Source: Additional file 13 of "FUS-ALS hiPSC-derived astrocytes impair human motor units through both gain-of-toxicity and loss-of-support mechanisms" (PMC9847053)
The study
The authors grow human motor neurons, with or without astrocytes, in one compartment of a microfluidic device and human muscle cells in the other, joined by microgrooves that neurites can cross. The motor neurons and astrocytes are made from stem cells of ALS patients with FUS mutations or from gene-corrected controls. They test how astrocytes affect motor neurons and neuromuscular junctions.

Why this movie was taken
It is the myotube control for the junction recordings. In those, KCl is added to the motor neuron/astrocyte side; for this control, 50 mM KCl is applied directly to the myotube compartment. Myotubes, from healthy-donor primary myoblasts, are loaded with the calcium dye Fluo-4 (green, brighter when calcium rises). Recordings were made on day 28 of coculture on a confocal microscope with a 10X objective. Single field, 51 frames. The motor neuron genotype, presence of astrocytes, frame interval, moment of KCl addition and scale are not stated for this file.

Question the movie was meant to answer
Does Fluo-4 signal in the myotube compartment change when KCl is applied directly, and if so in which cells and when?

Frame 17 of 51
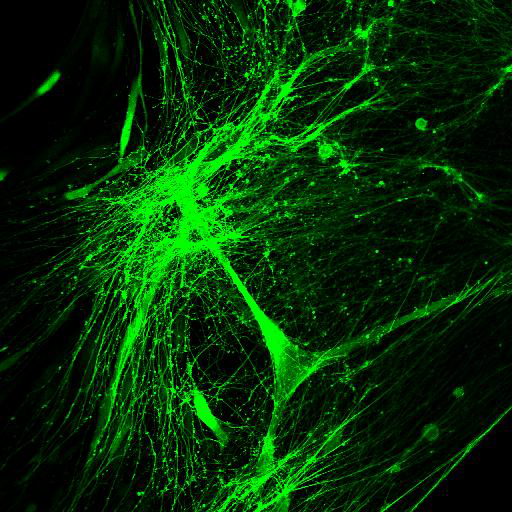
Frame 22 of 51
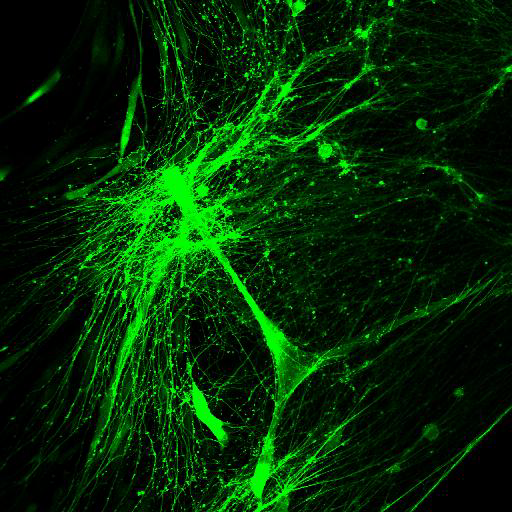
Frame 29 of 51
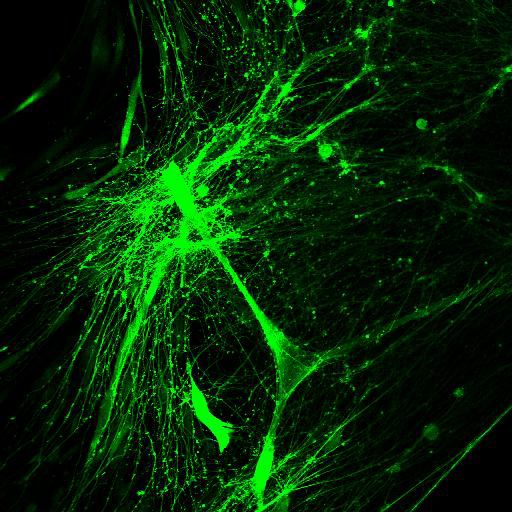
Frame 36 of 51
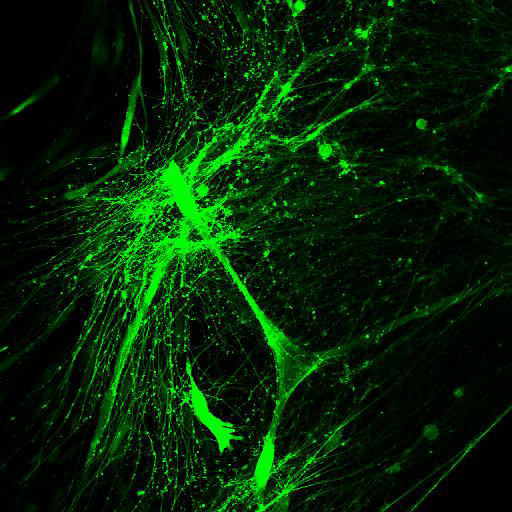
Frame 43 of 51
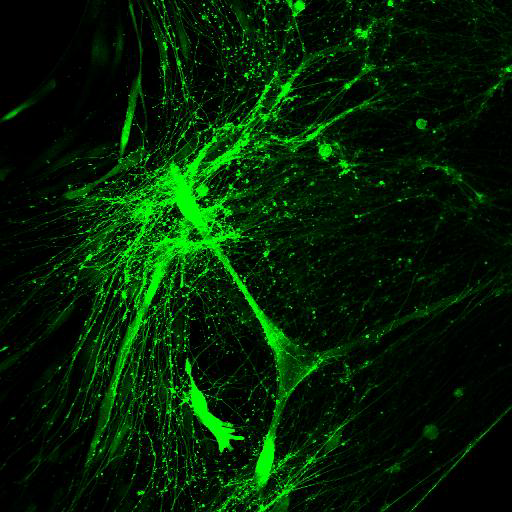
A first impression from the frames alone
Second calcium rise travels as a short, self-limited band along one cell, outward from its inner end, with recovery behind it. Seen: the cell responds in the first sweep, is dim again around frames 14-15, then flares at its inner end at frame 16. The flare becomes a compact band that moves toward the field edge over about 35 frames and re-brightens late as it enters the narrow end, while the cytoplasm behind it recovers. Known: KCl-driven Cav1.1-RyR1 release is fast and nearly cell-wide, and this is neither. Inference: a regenerative store-release wave, or a travelling zone of calcium entry, starts after the first response is over. It begins at the end facing the hub and runs back toward the side where KCl seemed to arrive, so a spreading KCl front does not explain it. The background mentions no such slow wave.

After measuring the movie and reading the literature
Slow second calcium wave crosses potassium-stimulated muscle cells
After potassium is added and the first calcium flash has faded, one slender cell (probably a muscle cell) lights up again at one end and a short bright band creeps along it, slowing as it goes, before that end pulls in; two other cells in the same single movie show slow second fronts without so clear a band.

The claim rests on one cell in one movie, and the decisive tests (calcium-free medium, store block, damage dye, cell identity, repeat recording) cannot be run here. The one mechanistic test available, constant front speed, came out against a classic regenerative wave.

What is seen is clear. When KCl reaches the muscle side, the slender cell at the upper left brightens over its whole length within one or two frames and has largely faded by frame 15. At frame 16 its inner end flares well above the first response. A compact band then moves outward; the cytoplasm ahead stays dim until it arrives, and the cytoplasm behind dims, though 12 frames later it is still 1.5 to 6 times baseline. The field does not drift. By frame 29 the front had advanced 31 px while the inner end had moved about 2 px, so this stretch is real propagation.

The first reader overstated some points. The front slows from 4.1 to about 1.4 px per frame. The inner end retracts from about frame 35, and after frame 40 the front keeps its distance from it, so late travel is largely the shortening cell. The late re-brightening is slight, and the band leaves the field, so self-limitation is not shown. Second fronts were measured in 3 of 8 cell bodies looked at, starting at frames 16-19: this cell, a near-saturated spindle cell and a bottom cell spreading both ways. Their directions differ, which argues against one KCl front. Only the slender cell gives the full band.

My reading, an inference at about 0.6, is a slow intracellular calcium wave ignited at the cell end after the depolarisation response. A brief entry of calcium at a stressed end, then spread and clearance, is the main rival and fits the slowing. Whether the cell is a myotube is unproven; about a quarter of nuclei in these cultures lack MyHC.

None of five movies with KCl on the motor neuron side shows a band, only near-synchronous late brightening in a few cells. That is a different stimulus, so it settles neither specificity nor repeatability.

The paper uses direct KCl as a denominator for active myotubes, plots no trace from this control in Fig. 6, and in the passages I found mentions no wave. The nearest paper opened shows calcium waves from local sites in myotubes with an RyR3-like channel, under caffeine; a slow second rise after depolarisation is also established. What remains new is a delayed, slowing band after KCl in one presumed human myotube: a new case of a known kind, mechanism open.

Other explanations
1. Brief calcium entry at a stressed or damaged cell end, then diffusion with removal (0.2). For: abrupt start at an end, square-root-of-time spread, later retraction. Against: the source end falls from 90.7 to 20 within 12 frames while the band advances, so entry there is not sustained. Dye loss cannot be judged well because the end later retracts. Untested with a damage dye.
2. Retraction carrying a fixed bright zone (0.05 as the whole account; a large part after about frame 40). Against: inner end moves about 2 px by frame 29.
3. Focus drift or artefact (0.02). Against: zero field drift, stable neighbours.
4. A spreading KCl front (0.03). Against: whole cell already responded at frames 10-11; second fronts run in different directions.
5. A signal from neurites or neighbours as the full cause (0.05). Three cells start within frames 16-19, which fits a shared trigger; nothing tests it.
Remaining 0.05: unlisted.

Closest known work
Nearest, opened: PMC2902508. Myotubes expressing frog beta-RyR (RyR3-like) show calcium waves from specific sites at 15-72 um/s, and at high caffeine a near-instant whole-cell rise followed by waves. Same: order of events and local start. Differs: caffeine, not KCl; beta-RyR cells did not respond to KCl and alpha-RyR cells responded uniformly; faster, repeated waves.
PMC6026899 (opened): depolarisation gives a fast RyR1 rise then a slower IP3-receptor rise; 65 mM K+ gives mitochondrial calcium waves at 0.25 um/s in mouse fibres. Differs: mitochondrial, adult fibres.
PMC5593883 (opened): depolarisation response fills a C2C12 myotube in under 25 ms; locally uncaged calcium spreads only about 20 um.
PMC3967686 (opened, a check, no matching passage; abstract): raised K+ increases wave frequency in urethral interstitial cells.
Left as new: a delayed, decelerating cytosolic band after direct KCl in one presumed human myotube in coculture.

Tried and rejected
Drift and duplicated frames: none. Constant-speed front: worse than square root of time. Pure retraction: rejected to frame 29, accepted as a large part after about frame 40. Travelling bands in five other movies: none; only near-synchronous re-brightening. The file 10 curved-cell axis ran partly off the cell, so only its bright stretch was read. Hub and left-lobe kymographs were unreadable from saturation and neurite overlap. Inner-edge positions depend on a fixed threshold. Ten literature searches gave no exact match; they cover titles and abstracts only.

